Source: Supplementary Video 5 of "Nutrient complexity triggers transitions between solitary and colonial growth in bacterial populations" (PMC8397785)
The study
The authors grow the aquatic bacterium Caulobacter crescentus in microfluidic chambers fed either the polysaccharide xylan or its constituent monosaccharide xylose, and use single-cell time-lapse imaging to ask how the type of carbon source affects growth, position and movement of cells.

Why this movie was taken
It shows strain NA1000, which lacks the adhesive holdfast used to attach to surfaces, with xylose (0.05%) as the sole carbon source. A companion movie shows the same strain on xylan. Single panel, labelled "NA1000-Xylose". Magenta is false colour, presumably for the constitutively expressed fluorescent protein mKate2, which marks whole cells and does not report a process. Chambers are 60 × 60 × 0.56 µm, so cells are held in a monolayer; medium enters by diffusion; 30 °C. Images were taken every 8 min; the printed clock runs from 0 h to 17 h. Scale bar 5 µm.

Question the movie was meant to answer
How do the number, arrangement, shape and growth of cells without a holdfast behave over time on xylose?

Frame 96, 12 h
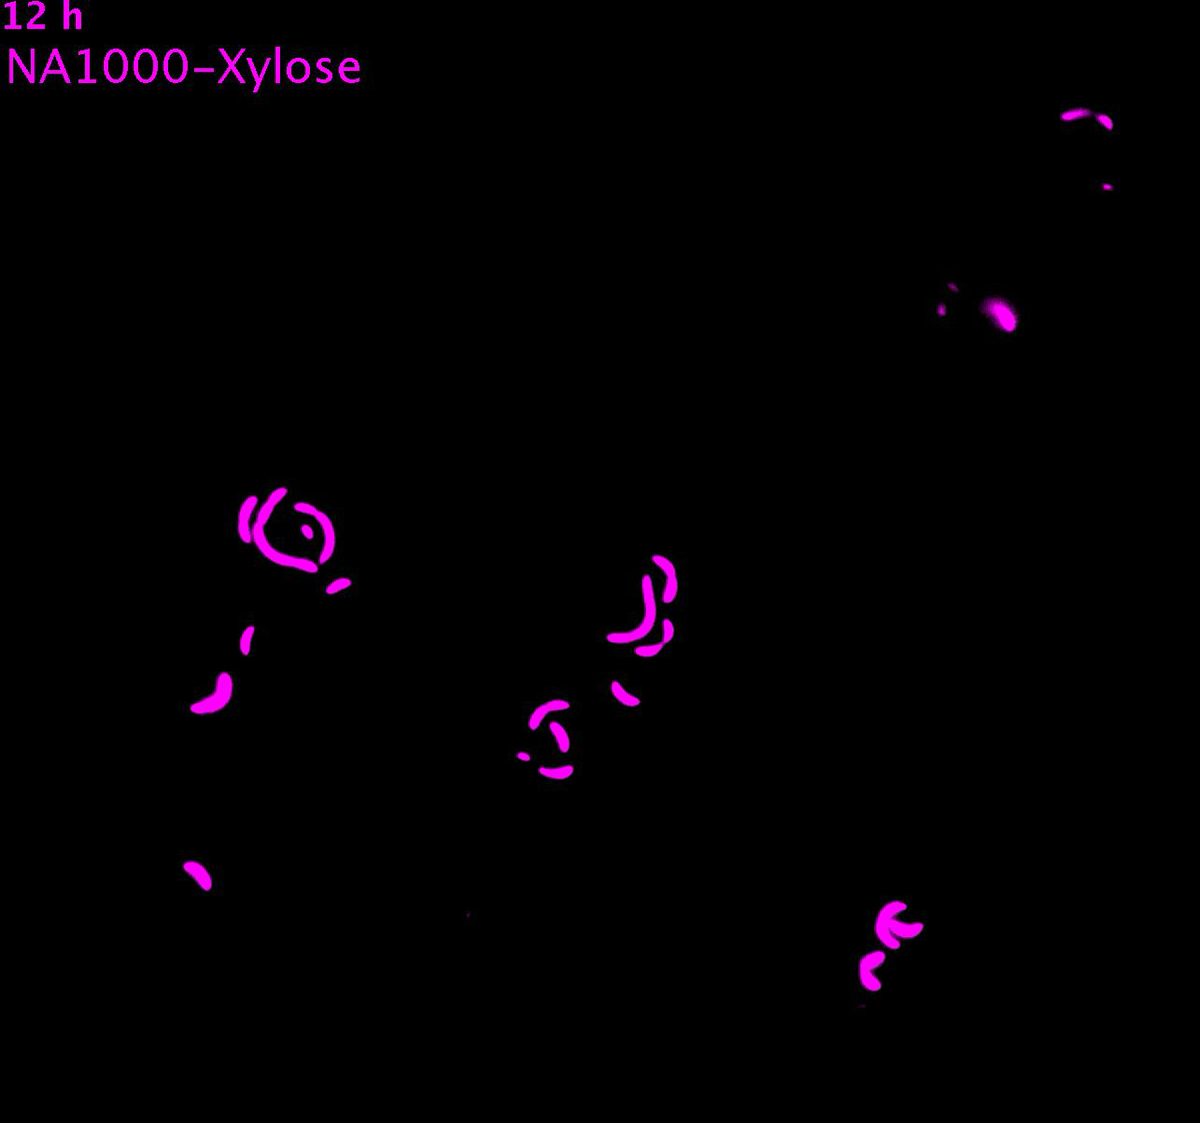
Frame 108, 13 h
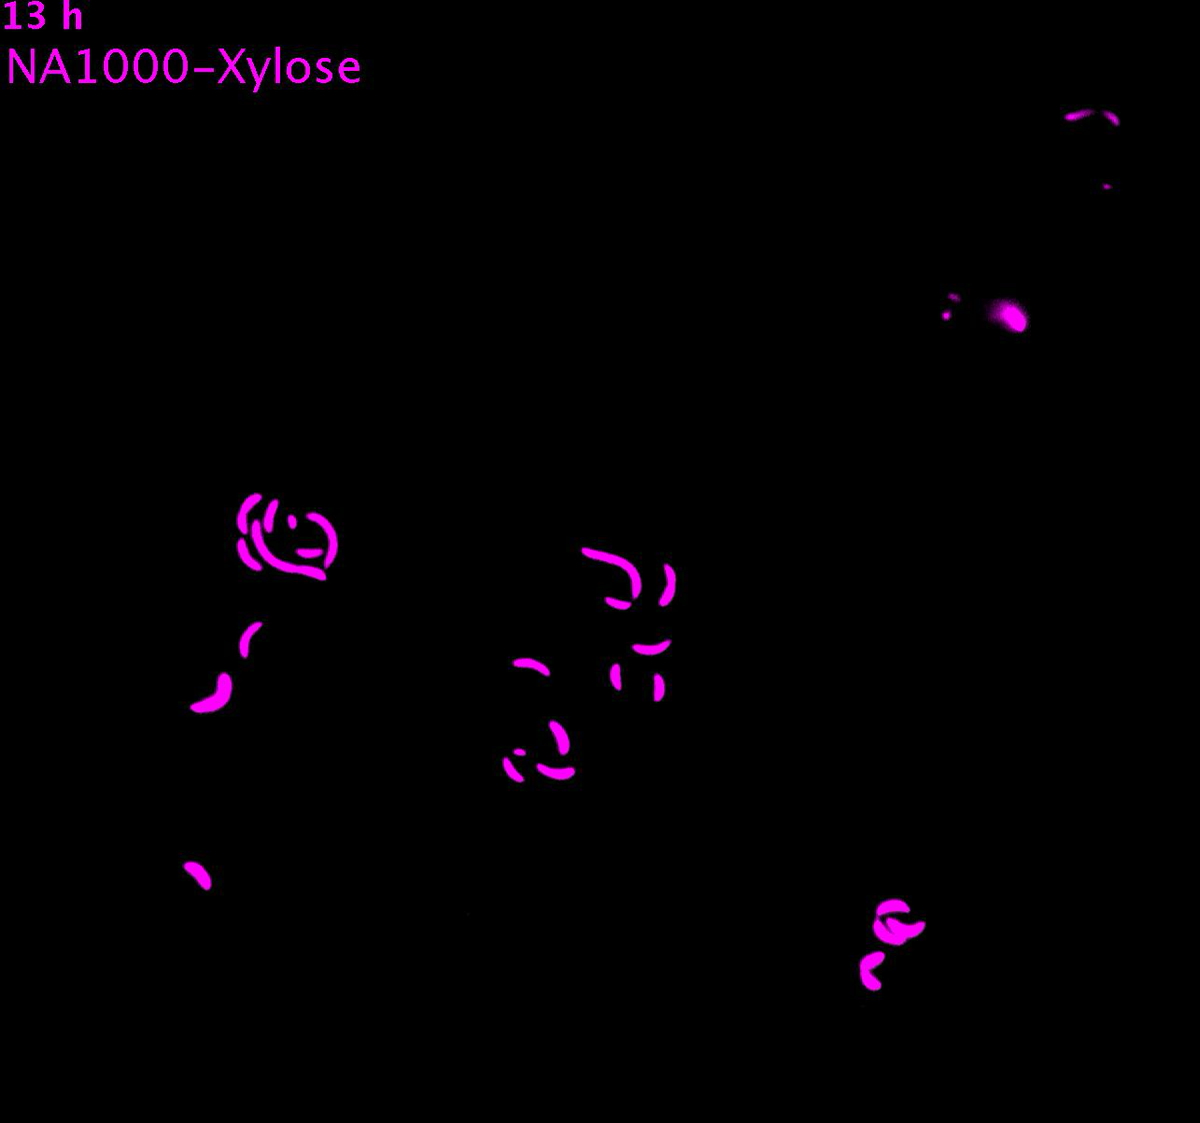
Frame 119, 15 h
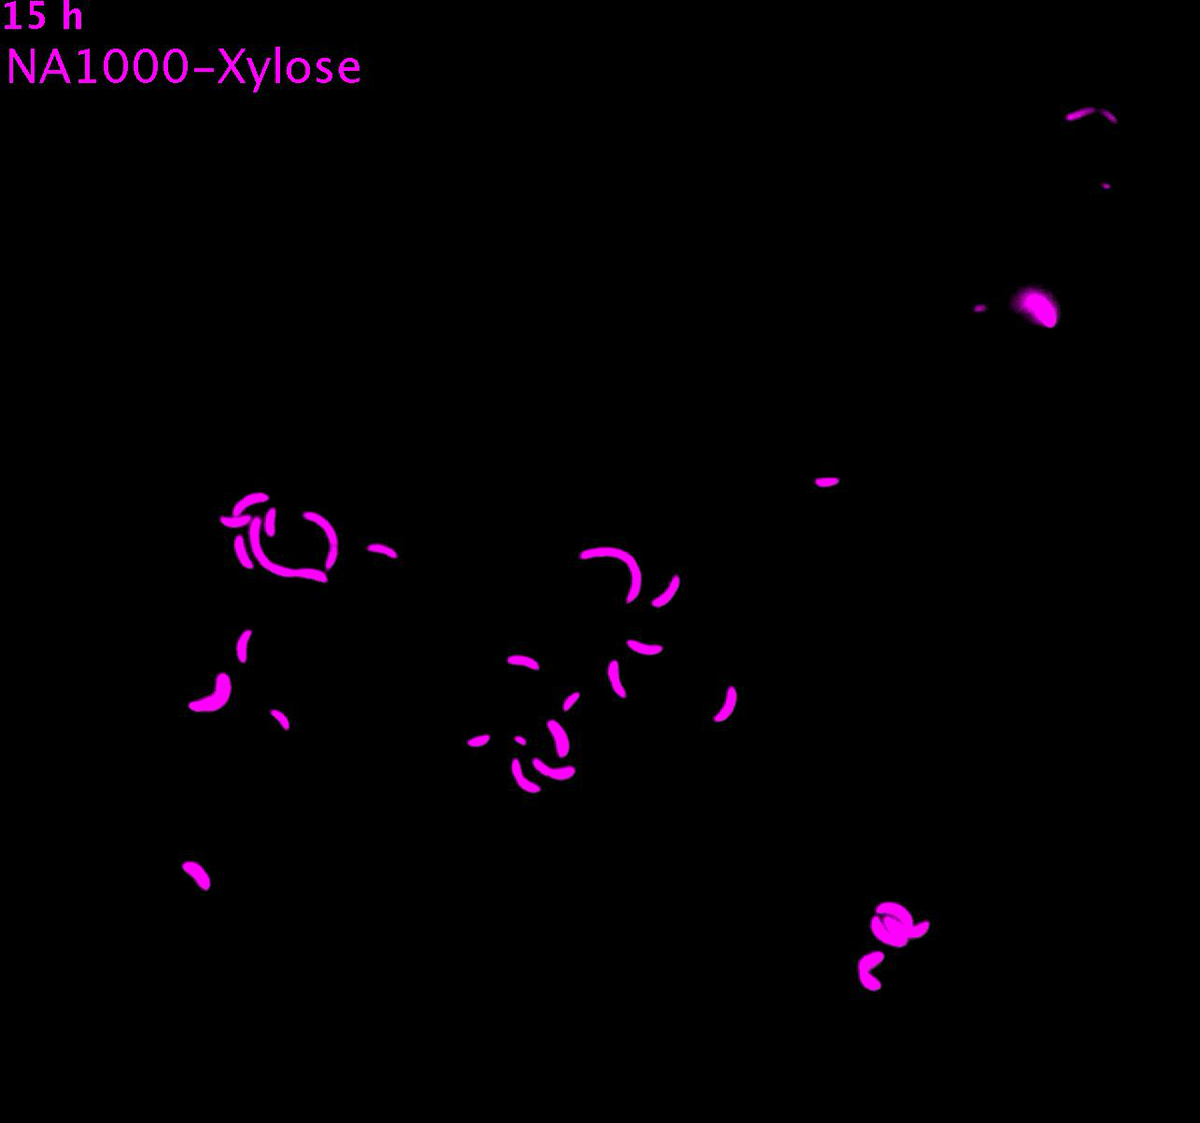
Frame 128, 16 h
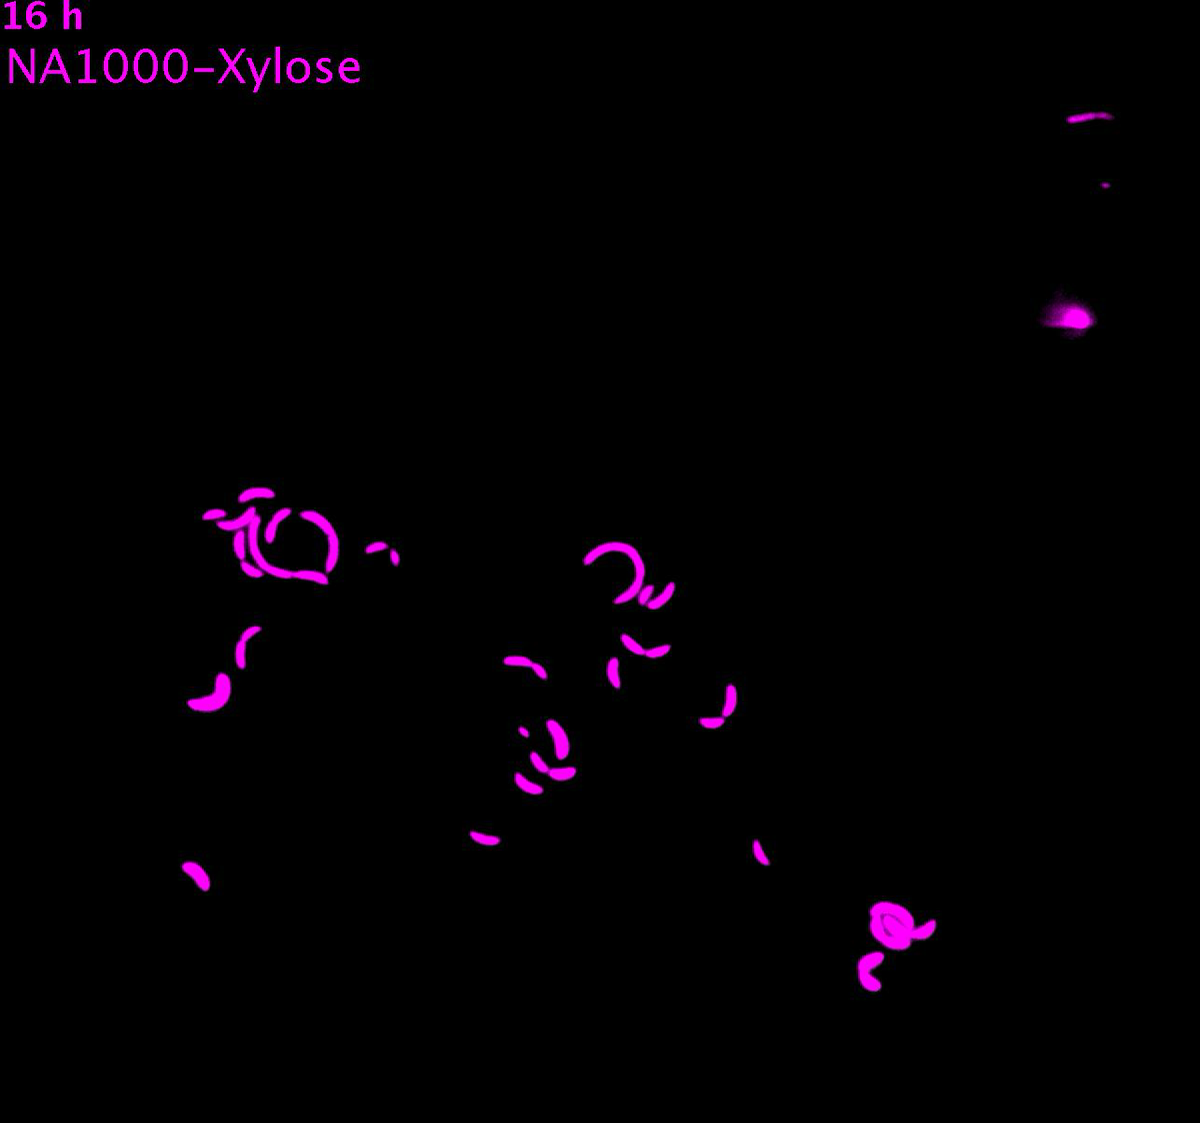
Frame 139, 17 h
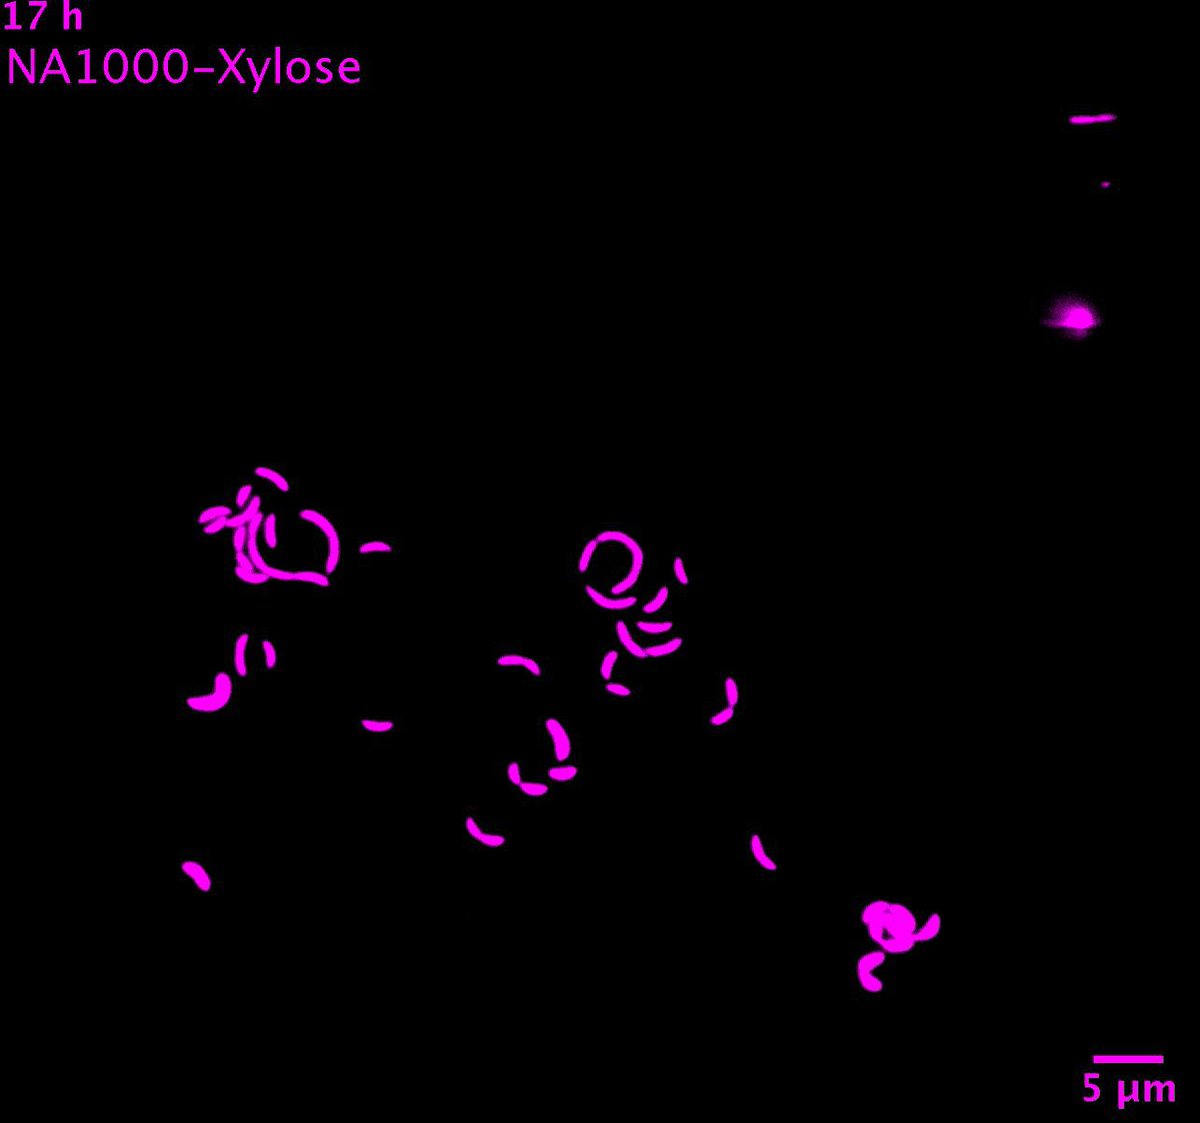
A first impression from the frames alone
A long cell sheds short daughters from both ends while its middle stays undivided for over 5 h. Seen: the rod loses a hinged lower piece by about frame 103 and another around 108-111. It then pinches pieces off the opposite end (frames 111-119 and 123-128), has a separate lower piece again by 131, and constricts at the other end by 139. The long central arc shows no constriction in the sampled frames. Established: a stalked Caulobacter mother normally releases daughters from the new pole only, with FtsZ placed away from the poles by MipZ. Inference: this may be a filament with two active division sites near its poles, or a chain of unseparated sisters each budding outward. Pieces leave both ends in an order that is neither simultaneous nor strictly alternating, so the two sites may run separate clocks. The notes suggest two sisters, but the missing mid-arc waist leaves that open.

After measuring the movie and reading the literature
Long bacterium sheds daughters from both ends
One over-long Caulobacter cell pinches off five short daughters, three from one end and two from the other, and begins a sixth while its middle shows no constriction for about six hours; two over-long cells in the companion movie also shed from both ends, but other long cells do so from one end only.

Caulobacter normally keeps a stalked mother in place and releases swimming daughters from the opposite pole. The finding says one long cell of the holdfast-less strain releases short daughters from both ends while its centre stays whole.

What could not be tested comes first. There is no membrane, FtsZ, MipZ, origin or pole marker, and the display is saturated. Whether the arc is one compartment, and how its sites are chosen, is therefore inference. Supplementary Figure 8, which shows this experiment, could not be opened.

The observation itself holds. Traced tip to tip at full frame rate, the arc arises at frames 87-90 when a body of about 9-10 µm splits near its middle. It then loses pieces at 100-101 (lower), 106-107 (lower), 112-113 (upper), 122-123 (upper) and 130-131 (lower), with a sixth waist near the upper end at 138-139. Pieces neck down while continuous with the arc, and its length falls by 1.4-2.8 µm each time. The width scan that resolves the end necks finds none in the middle for 6.5 h. A free cell brushes the lower limb at 127-130 but is separate. The arc is 5.6-10 µm long; the median cell is 2.8 µm.

Two long cells in the NA1000 xylan movie also release from both ends, by eye. Against a general rule, another long arc in the same movie and the long CB15 cell on xylose shed from one end only. Length alone therefore does not predict the pattern, and I do not claim it for all filaments or for the strain. Middles are not forbidden: the parent and a xylan filament split near mid-cell.

The best reading is a mildly filamentous cell with more than one possible division site (about 70%). Four of six waists lie at 0.23-0.24 of its length, but two do not (0.16, 0.28), and the length added between losses varies. Two unseparated sisters each budding outward (about 24%) remain possible. Two losses at one end 48 min apart looked like evidence against this, but the one-ended CB15 cell does the same, so I dropped it. The idea of two separate clocks is untested.

The paper's text and legends that I read use these movies for cell counts and growth rates only. NA1000 filaments that resume division and bud off smaller cells are already published (PMC6703425), and quarter or half sites are known in E. coli filaments (PMC9233674). What is left is the end-by-end record in Caulobacter: a real new case of a known kind.

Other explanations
1) Two unseparated sisters back to back, each an ordinary mother budding from its outer pole (about 24%). For: fits two active ends; a closed septum without a waist would be invisible; elongated mothers can lose two pieces from one end about 48 min apart (CB15 cell). Against: no mid-arc dip in 6.5 h, though end necks are resolved by the same measure; no photobleaching or membrane test exists here.
2) End pieces were touching neighbours (about 3%). Against: pieces neck off a continuous body and arc length drops each time; the real visitor at 127-130 is distinguishable.
3) One-ended shedding with ends confused (<2%). Against: both tips followed frame to frame.
4) Imaging or splicing artefact (<2%). Against: steady elongation between losses.

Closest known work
PMC6703425 (opened, passages read), nearest: NA1000 Caulobacter filaments with one connected cytoplasm, restarting division in fresh medium, and 'cells of various sizes budded off from the parent cell filaments'. Same: strain, filament, smaller cells budding off. Differs: passages read do not say which end, in what order, or whether a core persists; its movies were not watched.
PMC9233674 (opened, passages read): uropathogenic E. coli filaments pinch off smaller newborns; DamX rings at quarter or half positions. Differs: another species, with Min. It cites Wehrens 2018, which I did not find in the search and could not open; its quarter-site rule is a lead from memory.
PMC3355305 (opened, passages read): MipZ gradient blocks polar FtsZ in Caulobacter; no end-shedding filaments in the passages read.
PMC9839882 (abstract only): antibiotic filaments dividing asymmetrically.
Left as new: only the end-by-end record in Caulobacter.

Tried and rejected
Strict alternation or simultaneity: rejected (L, L, U, U, L, (U)). Constant added length between losses: not supported (2.65, 1.61, 1.27, 2.90, 2.75 µm). A strict quarter rule: 4 of 6 only. Length alone as predictor: not supported (ring-group arc, CB15 cell). 'Filament middles never divide': rejected (parent at 87-90; a xylan filament at 70-78). Quick same-end repeats as proof against two sisters: dropped, the CB15 one-ended cell does it too. Lengths in a check discarded because the crop cut the arc; a check used a larger box.

